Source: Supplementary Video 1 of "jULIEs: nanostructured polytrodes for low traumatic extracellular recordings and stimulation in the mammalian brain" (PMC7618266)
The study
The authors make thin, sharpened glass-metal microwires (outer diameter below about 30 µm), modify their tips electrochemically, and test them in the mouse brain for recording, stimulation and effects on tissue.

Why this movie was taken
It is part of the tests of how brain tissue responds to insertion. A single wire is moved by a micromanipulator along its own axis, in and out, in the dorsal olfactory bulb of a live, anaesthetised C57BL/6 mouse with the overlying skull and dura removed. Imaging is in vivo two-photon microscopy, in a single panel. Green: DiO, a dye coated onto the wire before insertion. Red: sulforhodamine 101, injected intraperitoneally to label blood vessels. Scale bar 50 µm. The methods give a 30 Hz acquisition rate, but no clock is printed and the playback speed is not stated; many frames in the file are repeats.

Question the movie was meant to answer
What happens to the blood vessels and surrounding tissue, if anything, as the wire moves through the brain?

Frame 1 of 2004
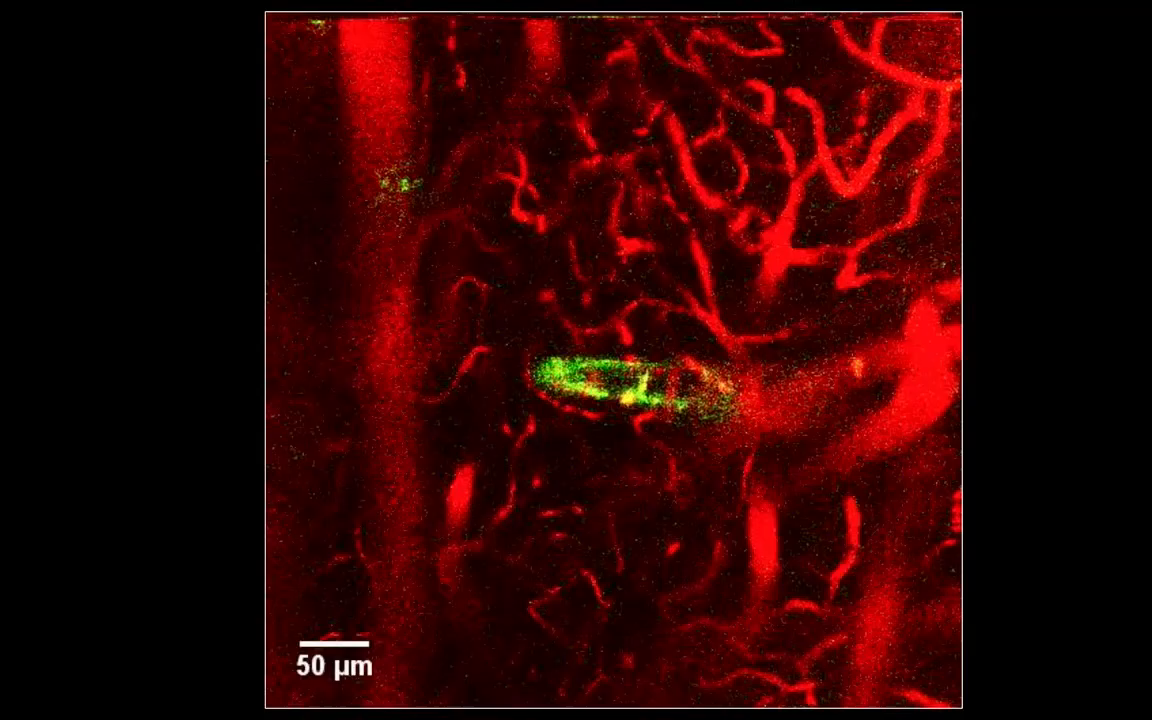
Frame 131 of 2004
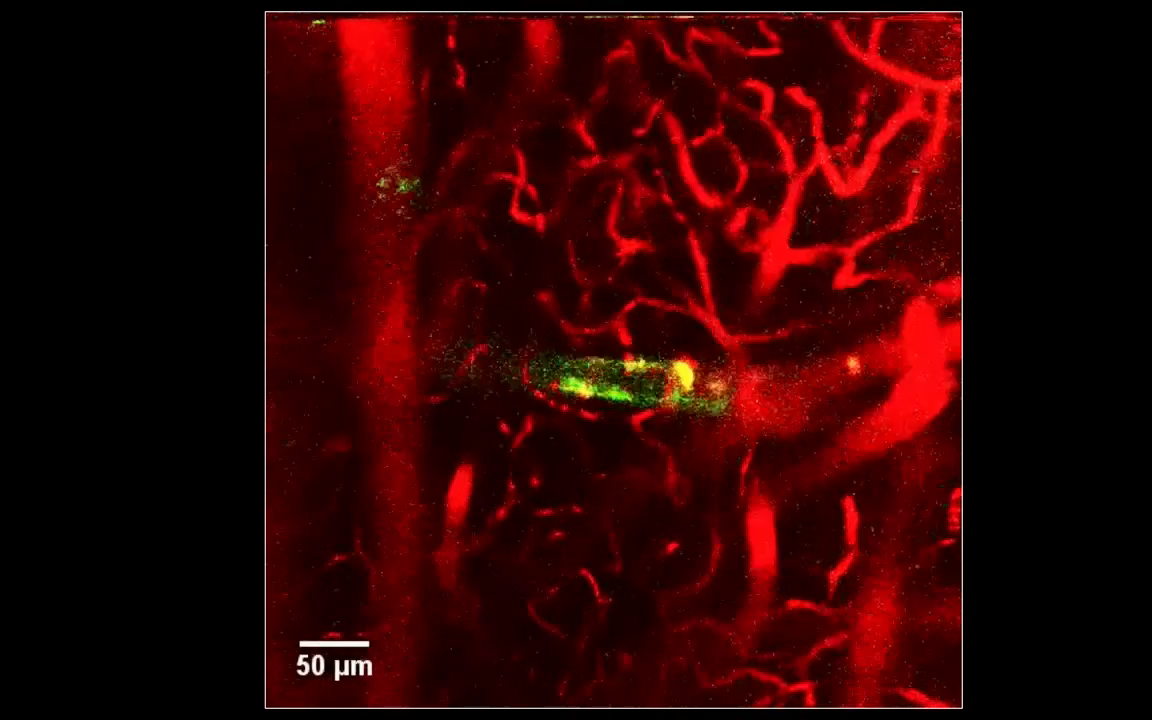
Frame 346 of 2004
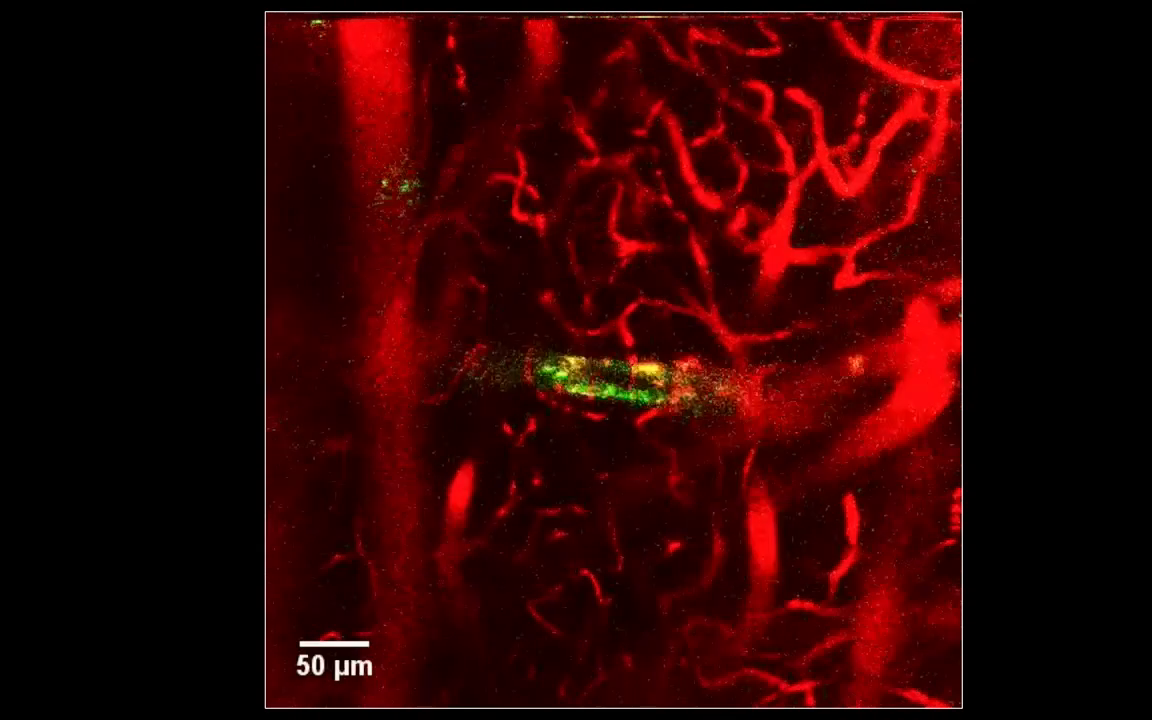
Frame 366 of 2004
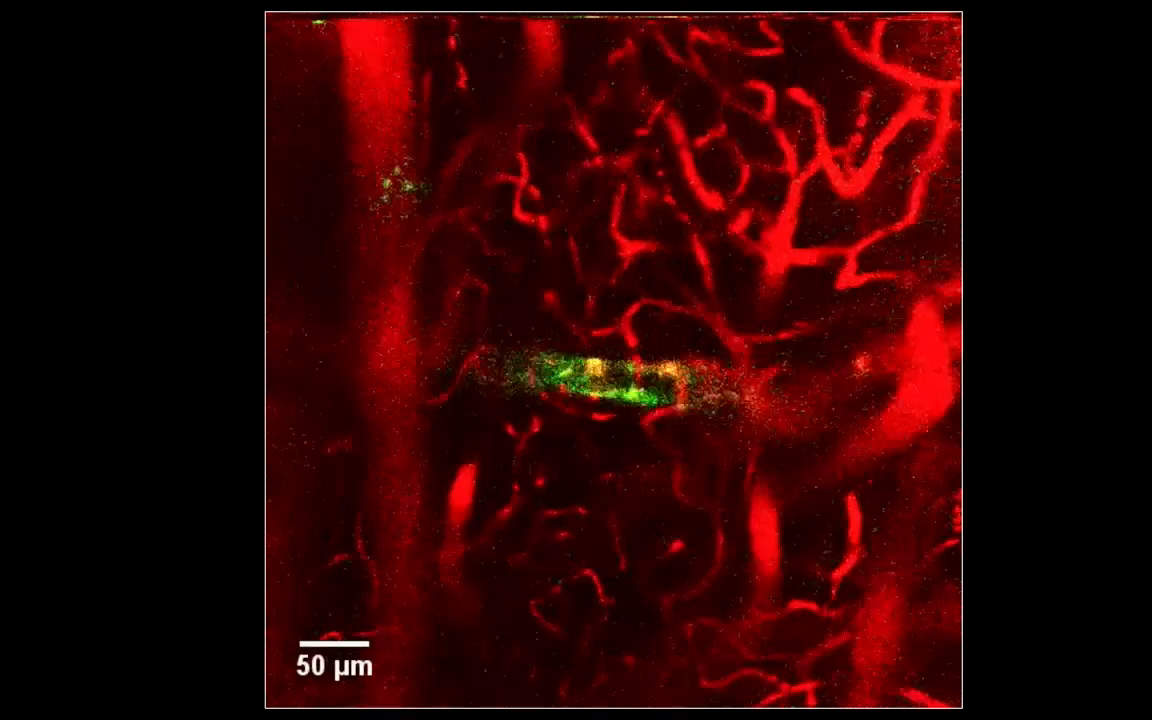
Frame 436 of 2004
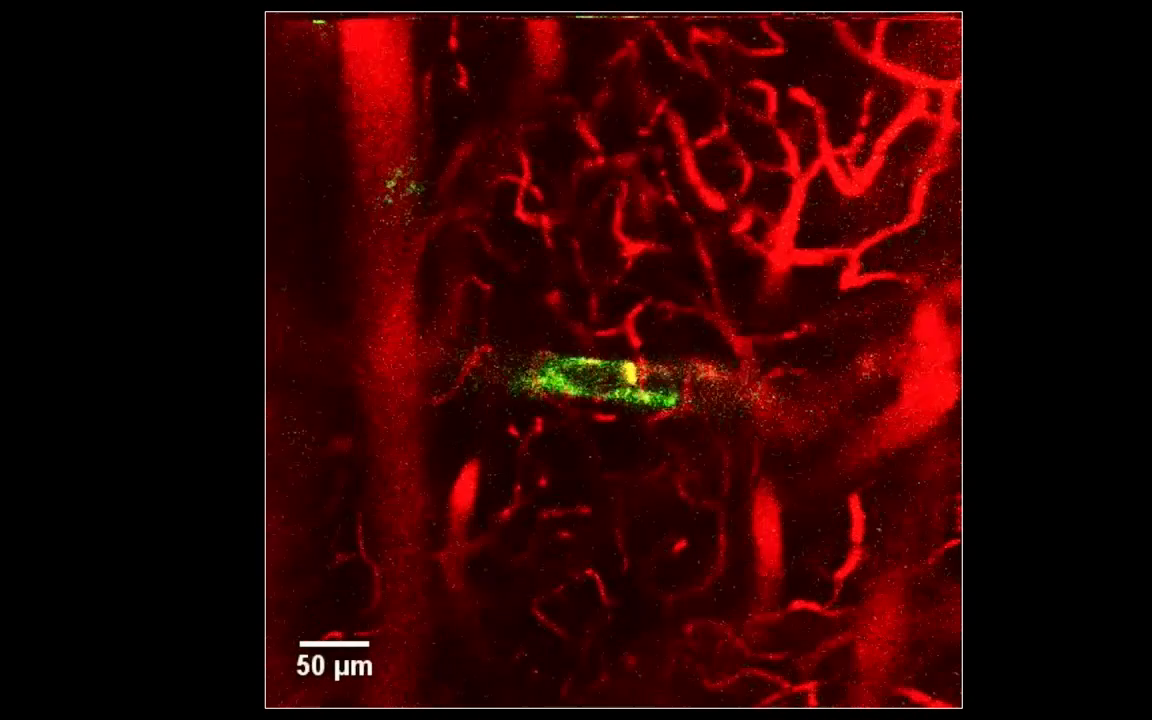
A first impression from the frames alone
A tissue-anchored body with signal in both channels is dragged with the strokes, perhaps farther than most vessels. Seen: a small spot with signal in both the DiO and plasma channels persists through the movie and was not described in the notes. It does not ride on the wire, because the coating slides by hundreds of micrometres while the spot stays. By eye it shifts roughly 15 µm between its furthest-in position (about 172-286) and its furthest-out position (about 541-886). It then returns by 1161 to about where it was at frame 1. It is compact on insertion and more diffuse on withdrawal. Inference: it may be a perivascular macrophage, an adherent cell, autofluorescent material, or tissue that took up DiO when the wire first entered. If its excursion really exceeds that of capillaries beside the tip, drag may be larger toward the entry side, where more shaft length grips the tissue and the free surface resists less. Its changing focus makes the amplitude uncertain.

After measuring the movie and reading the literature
Glowing speck shows brain tissue following the wire
In one stroke cycle of one wire in one mouse, a small two-coloured speck in the olfactory bulb moved back and forth by about 17 micrometres as the wire slid about 250 micrometres, in step with the blood vessels but farther than all 17 vessel landmarks measured, although the paper says the tissue is not dragged.

Not testable here: the spot's depth, its spectrum, and a second cycle. Everything below is one spot in one original stroke cycle.

As the wire is pushed and pulled, a small body on its entry side rocks with the tissue. It holds signal in both channels, and its green far exceeds what saturated vessels leak into that channel. The coating travels about 256 µm between reversals near frames 315 and 885, while the body moves 24 px, about 17 µm. It therefore belongs to the tissue.

All 17 vessel landmarks shift the same way. The body outruns 17 of 17, once a bead that jumped to a neighbouring bead is re-tracked; without that step, 16 of 17. Fifteen moved 6-11 µm; one capillary against the shaft nearly matched the body. Against the mean of 13 well-tracked landmarks the slope is 2.25, and 2.15 in sharply focused blocks only. Several results weaken this. The slope drops to 1.72 after frame 1000. Tissue beside the tip at matched lateral distance moves 16-18 px, leaving an excess of about 1.4x. A saturated edge of the wide vessel appeared to move about 28 px, though that edge is unreliable.

The file is a loop: noise repeats 1152 frames later. Frame 1161 is frame 9 again, so the first reader's 'return' was a replay. In original footage the body had returned to within 2-3 px by frame 1129.

The cause is inferred. Displacement decays away from the shaft. On withdrawal almost all motion comes in the first third of shaft travel, then stops, as friction giving way to slip would look. Insertion is less tidy: the body moves, pauses near frames 1025-1121, and moves again.

The proposed entry-side cause is not shown. A granule cluster far off axis moved 13-14 px while five nearby vessel landmarks moved 3.8-11.0 px, so closeness to the entry is not needed for such an excess. A superficial layer that moves more could explain both bodies, but two bodies without depth cannot establish it. Identity is open; green bodies away from the track in Fig 3a mildly favour autofluorescent or dye-laden cells.

The paper says capillaries slid 'without dragging the surrounding tissue' and gives no measurement in the passages read. In this movie tissue follows by 6-17 µm. Probe insertion is known to displace cortical vessels by up to about 35 µm, and friction drags gels around needles. This is a new case of a known kind.

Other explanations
1. Flake riding on the wire: rejected, under 3%; the shaft slides about 256 µm while the spot moves 17.
2. Oblique structure slipping through the focal plane: about 20% for a material share of the excess. For: strong defocus on withdrawal, vessels also change section. Against: slope 2.15 in in-focus blocks and both channels agree.
3. Spot and granules in a superficial or perivascular layer that moves more: about 40%. For: 2 of 2 non-vascular bodies measured exceed nearby vessels. Against: depth unmeasured; two bodies only.
4. Bleed-through: rejected for the green. The red may include plasma or sulforhodamine, since spot R/G is about 1.5 in and 5 out while granules are 0.2-0.6; clipping makes these ratios rough.
5. DiO left in tissue at first entry: about 25%. For: near the track. Against: green bodies also lie far off track.
6. Whole-field drift or breathing: rejected; displacement is graded around the shaft and turns at the shaft reversals.

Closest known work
Nearest: PMC7011942 (opened), silicon shanks inserted at 14-17 degrees in mouse cortex, optical flow on angiograms, lateral tissue displacement up to about 35 µm. Same: in vivo vessel displacement by a probe. Differs: larger shanks, stepwise insertion, no strokes, no non-vascular fiducial. Left as new: displacement around a roughly 30 µm glass wire during a push-pull cycle, and two green bodies moving more than nearby vessels.
PMC4611026 (opened): needle in gelatine, friction drags substrate forward and retraction pulls it back; same mechanism, phantom only.
PMC10624656 (opened): lipofuscin-like autofluorescence in microglia; a candidate identity only.
PMC8323825 and PMC13171100 (abstracts only): dimpling force in rat; meningeal macrophages in vivo.

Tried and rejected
Chained patch flow beside the spot (17-25 px): patches contain the spot or a clipped vessel edge, and NCC is inflated by template updating, so not used as independent neighbours. The same flow method supplies the 16-18 px comparison beside the tip and shares that caveat. The wide right vessel's left edge appeared to shift about 28 px by thresholding, more than the spot; it was set aside because the edge is saturated and changes with focus, but it counts against calling the spot the farthest-moving feature. Second cycle rejected as replicate. Colour ratios cannot separate DiO from autofluorescence. Only every 4th frame was decoded.

